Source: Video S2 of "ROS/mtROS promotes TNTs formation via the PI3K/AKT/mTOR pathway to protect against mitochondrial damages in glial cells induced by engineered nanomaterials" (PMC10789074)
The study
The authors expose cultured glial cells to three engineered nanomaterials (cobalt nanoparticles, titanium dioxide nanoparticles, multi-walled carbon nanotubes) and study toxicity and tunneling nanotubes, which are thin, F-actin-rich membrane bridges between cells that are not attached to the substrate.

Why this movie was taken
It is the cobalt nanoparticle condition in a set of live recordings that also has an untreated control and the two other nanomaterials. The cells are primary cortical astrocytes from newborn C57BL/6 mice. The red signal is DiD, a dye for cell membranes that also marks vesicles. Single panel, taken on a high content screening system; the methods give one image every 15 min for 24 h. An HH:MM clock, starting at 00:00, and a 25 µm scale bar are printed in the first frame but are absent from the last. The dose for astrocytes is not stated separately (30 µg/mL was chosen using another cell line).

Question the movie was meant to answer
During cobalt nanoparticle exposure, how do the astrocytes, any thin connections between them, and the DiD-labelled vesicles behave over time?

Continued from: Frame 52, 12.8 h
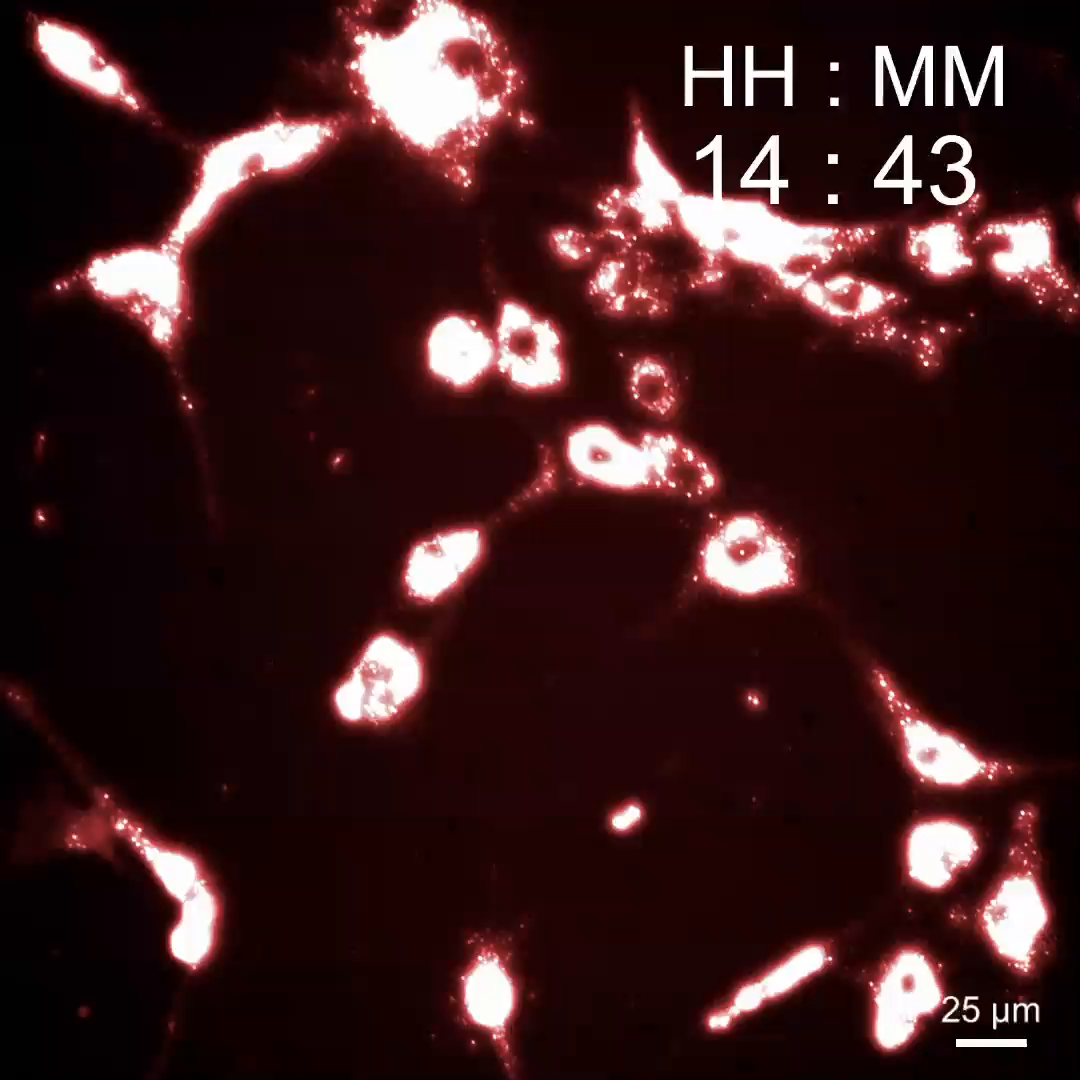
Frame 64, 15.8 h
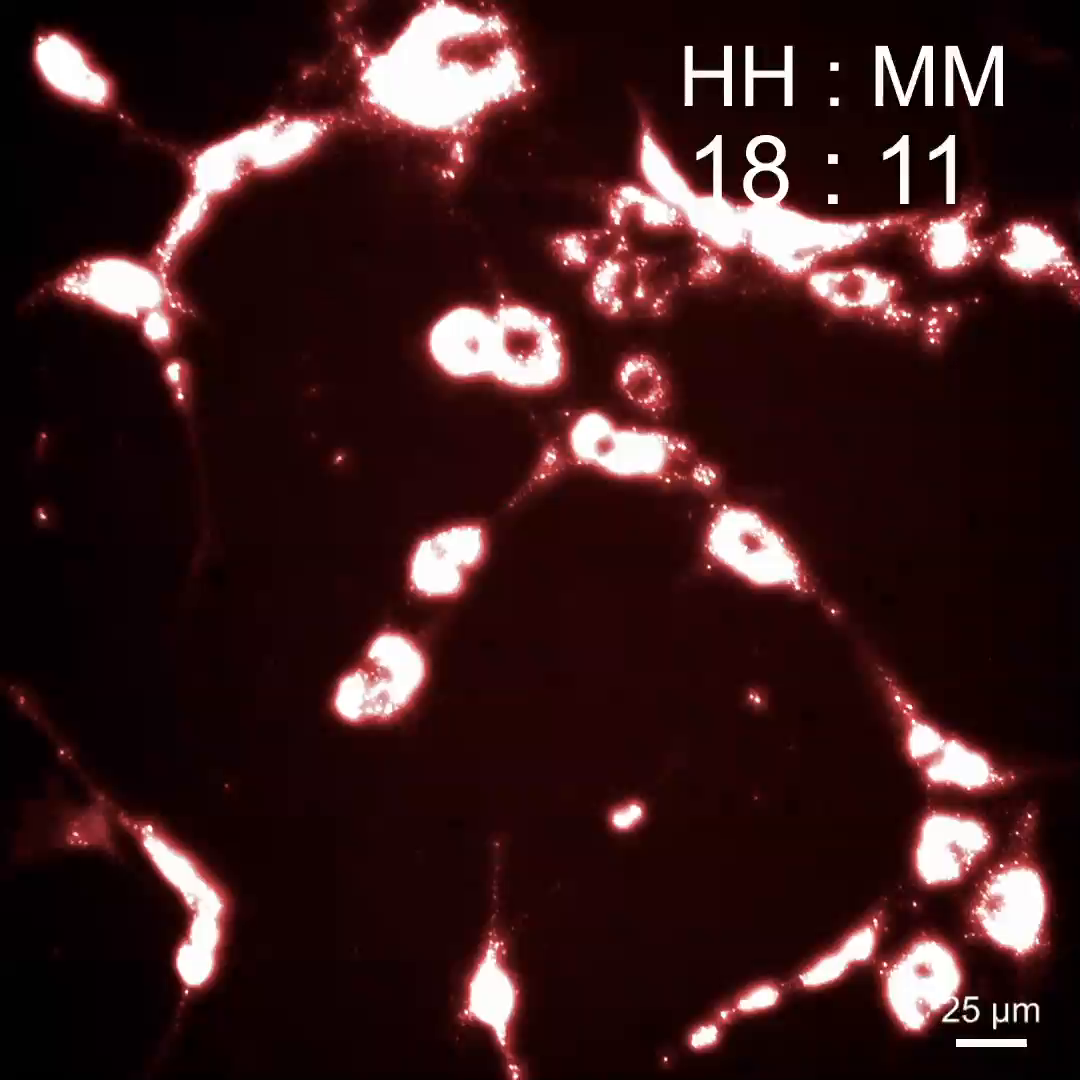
Several thinned cells now swell into beads along processes that stay intact. The lower-right rod forms connected segments by 15:18 and ends as three DiD-rich swellings, but a MitoTracker recording of the same field shows one unbroken process running through them to the neighbouring cluster. The left-hand cell pushes two swellings into the base of its fine process by 18:11, while the process itself continues to lengthen beyond them. Membrane tubes can pearl like this when tension rises or the cytoskeleton weakens; continuity argues against apoptotic fragmentation, though no label here reports death. Cytoplasm moving out into the left-hand process is an alternative for those two swellings.

The long bridge from the right-central cell strengthens, and that cell elongates along it, consistent with traction. A punctum sits near its base from 17:02 to 18:11 with little net movement, so vesicle transfer is still unproven. The neighbour pinches into two lobes by 18:11.

The bottom cell sends up a fine process, clear by 15:35, with a small bead budding to one side about half an hour later. It has no visible partner, so it is perhaps exploratory or a retraction fibre. All large cell bodies persist.

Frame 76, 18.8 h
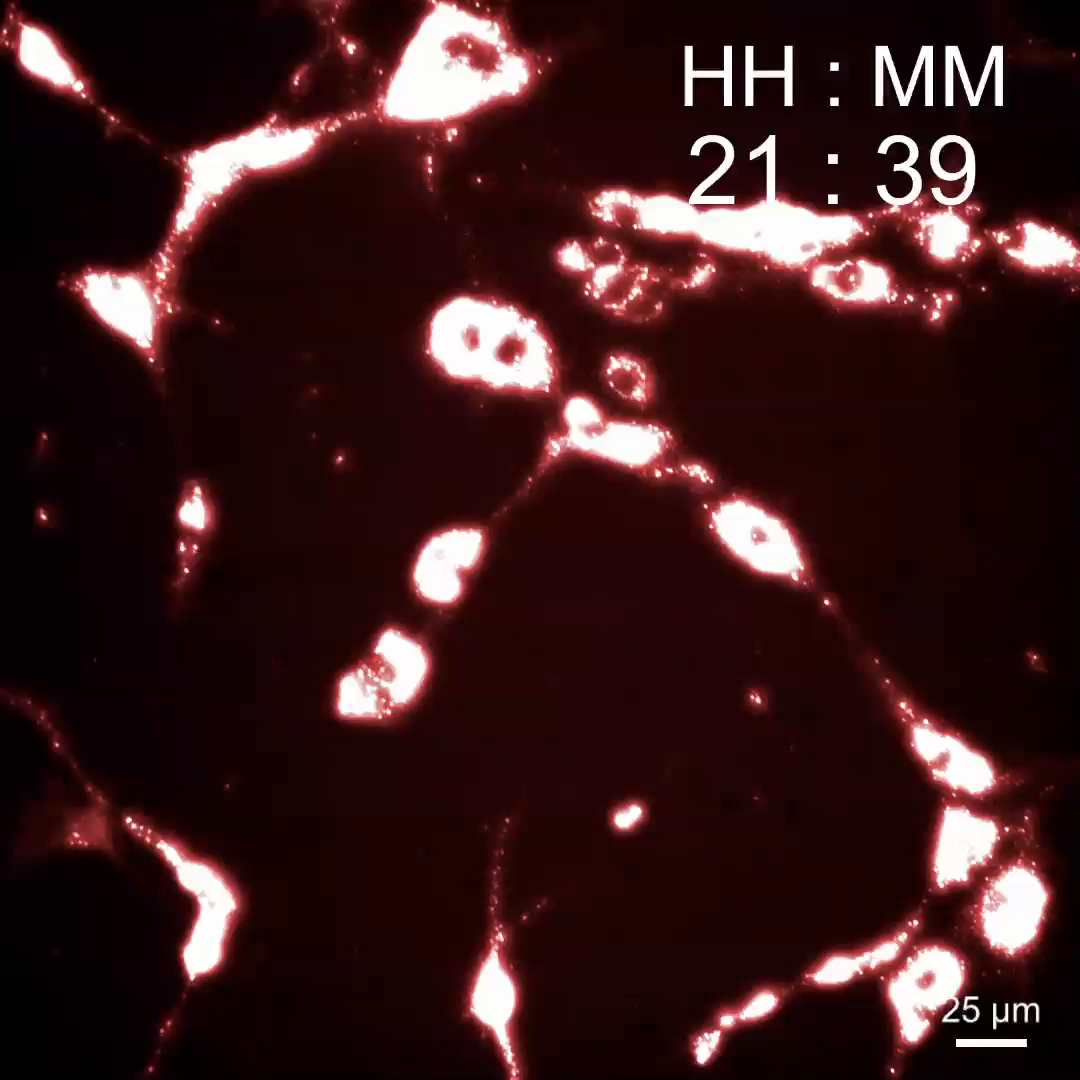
The left-hand cell sends cytoplasm out along the process it has been growing. The two swellings leave the cell body and travel down this process, speeding up from 20:30 and nearing its tip by 21:39 as one main swelling about 11 µm wide with trailing puncta. The upper one covers about 60 µm in 3.5 h, far slower than typical motor-driven vesicle transport. In the paired MitoTracker recording the main swelling is also brightly labelled, so it is probably a mitochondria-rich packet of cytoplasm or a small cell using the process as a track. The process lay ahead of it and was still lengthening, so a detached tail recoiling is unlikely. Behind it the process thins to a faint thread. No recipient cell is visible, so this is not transfer.

The central pair loses its cleft and shares one outline around two dark nuclei, but the two halves keep a roughly twofold difference in MitoTracker signal, which favours close contact over fusion.

The lower-right rod's swellings stay linked by thin, vesicle-bearing necks, further evidence that it pearls without breaking up. The bilobed bridge neighbour becomes a single elongated body. The bridge persists without visible transfer, while the side bud on the bottom cell's process grows into a fine branch. All large cell bodies remain.

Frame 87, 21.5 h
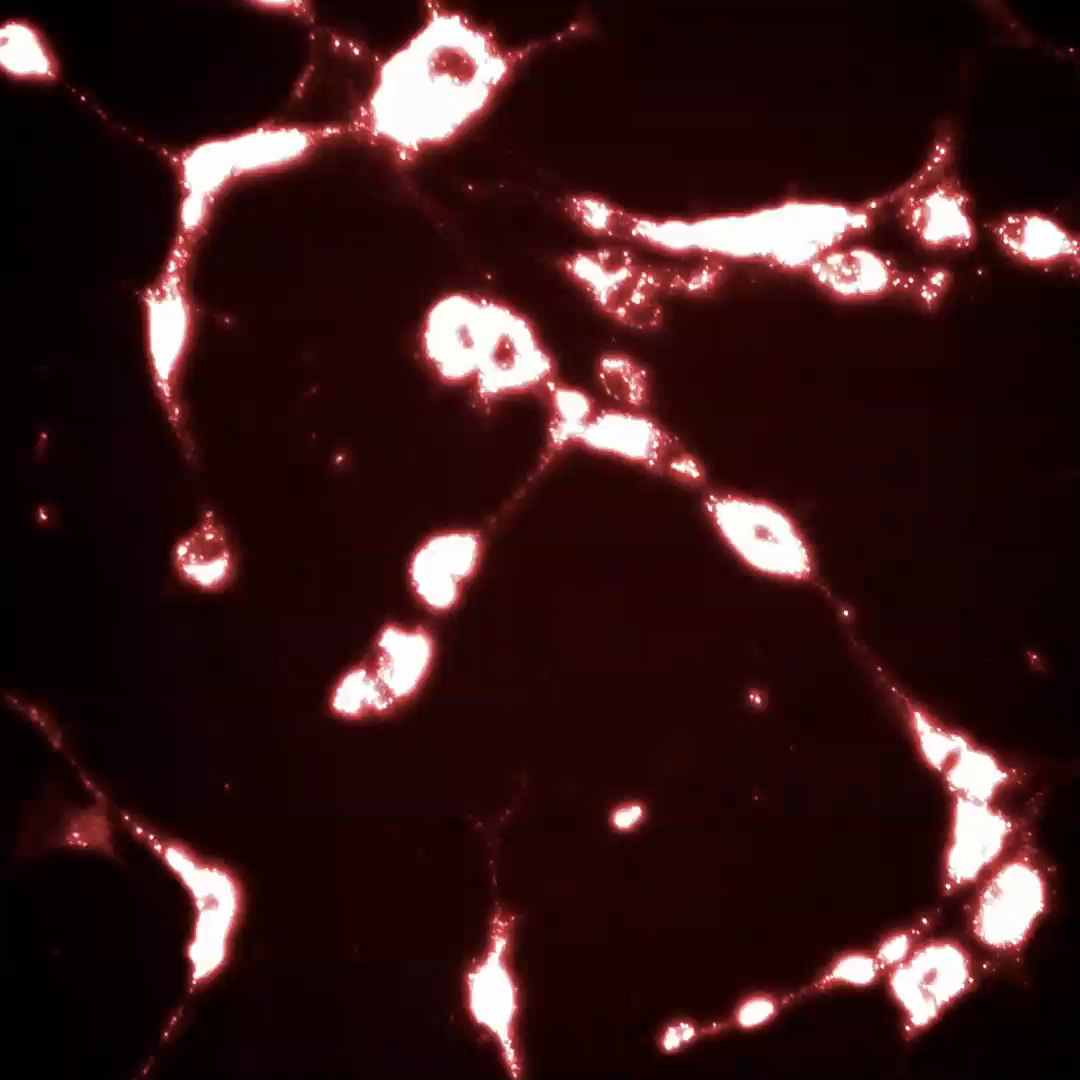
The swelling reaches the end of the left-hand cell's process and spreads there. It travels about 20 µm further and stops by about 22:48, when the process behind it has thinned almost or entirely below detection in both DiD and the paired MitoTracker recording. From about 23:40 it broadens into a vesicle-rich ring about 13 µm across around a dark centre, which could be a nucleus, a vacuole or a thin central area. A spreading tip filled with cytoplasm and a small crawling cell, perhaps a microglial contaminant, both fit. From about 23:58 MitoTracker again shows a faint process joining it to the left-hand cell, which narrows into a spindle and sends puncta down the same path.

The central pair regains a notch between its nuclei, favouring close apposition over fusion. The lower-right rod pearls further into rounded swellings on thin necks, but it remains one continuous process with MitoTracker. The largest upper cell extends a fine new process, and the bottom cell's process forks as its side branch fades, so these cells still remodel actively.

The long bridge persists, with no vesicle transfer shown. The culture is contracted but largely attached. Untreated astrocytes in the same series also contract into spindles and grow fine processes over this time, so these changes need not be caused by cobalt.

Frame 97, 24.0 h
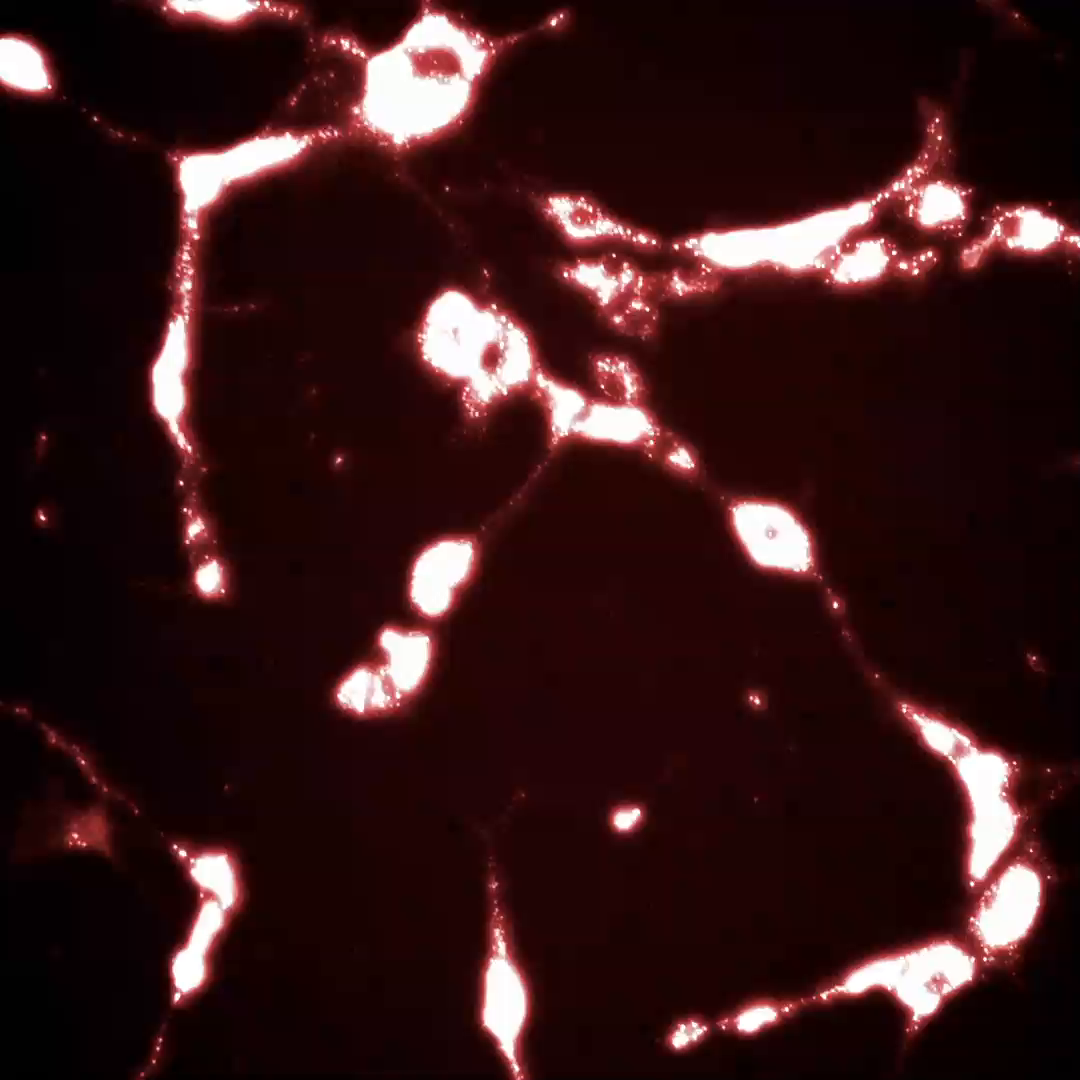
The left-hand cell fills its connection to the terminal swelling again. Its vesicle-bearing process thickens until DiD is continuous between them, making one beaded strand, while the swelling shrinks from a ring to a compact bulb and its dark centre is lost. The cell body also shifts about 10 µm toward the bulb. This favours a cytoplasmic swelling at the tip of the cell's own process, since a nucleus would not be expected to vanish; a contracted small cell hidden by saturation remains possible. No single vesicle is followed across.

The long upper-right cell pulls in its end nearest the centre, leaving a beaded tether to a small neighbour, again a strand drawn from existing contact. The lower-left cell pinches into two lobes. At lower right, the rod's inner swellings rejoin or overlap the adjacent cell, so they were not simply dying fragments.

The right-central cell becomes more compact as its bridge persists. Most bodies remain attached at the end of the recording. The printed clock has already passed 24:15, so the last images are about a day or slightly more into it. The visible response is contraction and remodelling. Untreated astrocytes in this series show the same kinds of change by 24:15, so a specific effect of cobalt is not visible here.

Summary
Cultured astrocytes balance adhesion and spreading against contraction while continually internalising membrane. At 00:00, DiD outlines broad, touching cells. Puncta appear in most cells by 01:09 and pack into perinuclear masses by 04:37, consistent with endosomes and lysosomes gathering near the nucleus. The field drifts by about 20 µm before 01:27 and two images are repeated (00:52 and 02:19), so the first step looks sharper than it was; the rise continues once the field is still.

The cells then contract unevenly. By 11:16 many are compact and joined by thin threads. A spindle cell collapses at 13:34–14:09 and beads by 18:11. From about 08:23 the left-hand cell grows a process at about 5 µm per hour; from about 18:11 to 22:48 a swelling travels to its end. A MitoTracker recording of this same field (Video S6) shows that much of the apparent shrinkage before about 05:00 is DiD leaving the thin margins, and that true contraction follows more gradually. Most bodies persist, in chains of spindles and beaded processes; one small bright lower-left body fades to a static patch by 04:37.

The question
Partly answered. The astrocytes contract and remodel but mostly stay attached. DiD-labelled vesicles multiply and cluster around nuclei, until saturation hides their number. The clearest connection, about 60 µm long by the end, links the right-central cell to its lower-right neighbour where a tapered contact already existed at 00:00. It fades in DiD between about 05:12 and 14:43, but MitoTracker shows it unbroken throughout, so it is a stretched contact containing cytoplasm rather than a newly built nanotube. A bead slides along it toward the neighbour from 05:12; its origin is unknown, so it is a candidate for transfer, not proof. F-actin content and freedom from the substrate are not reported.

Untreated astrocytes (Videos S1 and S5) also gather DiD vesicles, contract and grow fine processes. Between about 01:27 and 23:58 the MitoTracker-labelled area falls to roughly half in both the untreated and cobalt fields. With one field per condition and fading label, a cobalt-specific effect is not shown.

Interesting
1. The left-hand cell's swelling follows a process already growing ahead of it, shows a dark centre only from about 23:40, then becomes a bulb on a beaded strand. Displaced cytoplasm is likelier than a small migrating cell. Movement: confident; identity: low to moderate. A nuclear dye with astrocyte and microglial markers, imaged faster, would decide.

2. The small lower-left body fades early and hardly moves afterwards, keeping some DiD and MitoTracker signal. It may be the remnant of a lysed cell, or a flattened one. High confidence that it is the same object; low that it died. Test with a membrane-impermeant death dye and z-stacks.

3. The lower-right rod beads in DiD but stays continuous with MitoTracker, and its inner swellings rejoin or overlap the adjacent cell by the end. This suggests pearling of an intact process rather than apoptotic fragmentation. Moderate confidence. Test with live actin and tubulin labels, a caspase reporter and myosin inhibition, with and without cobalt particles or soluble Co²⁺.

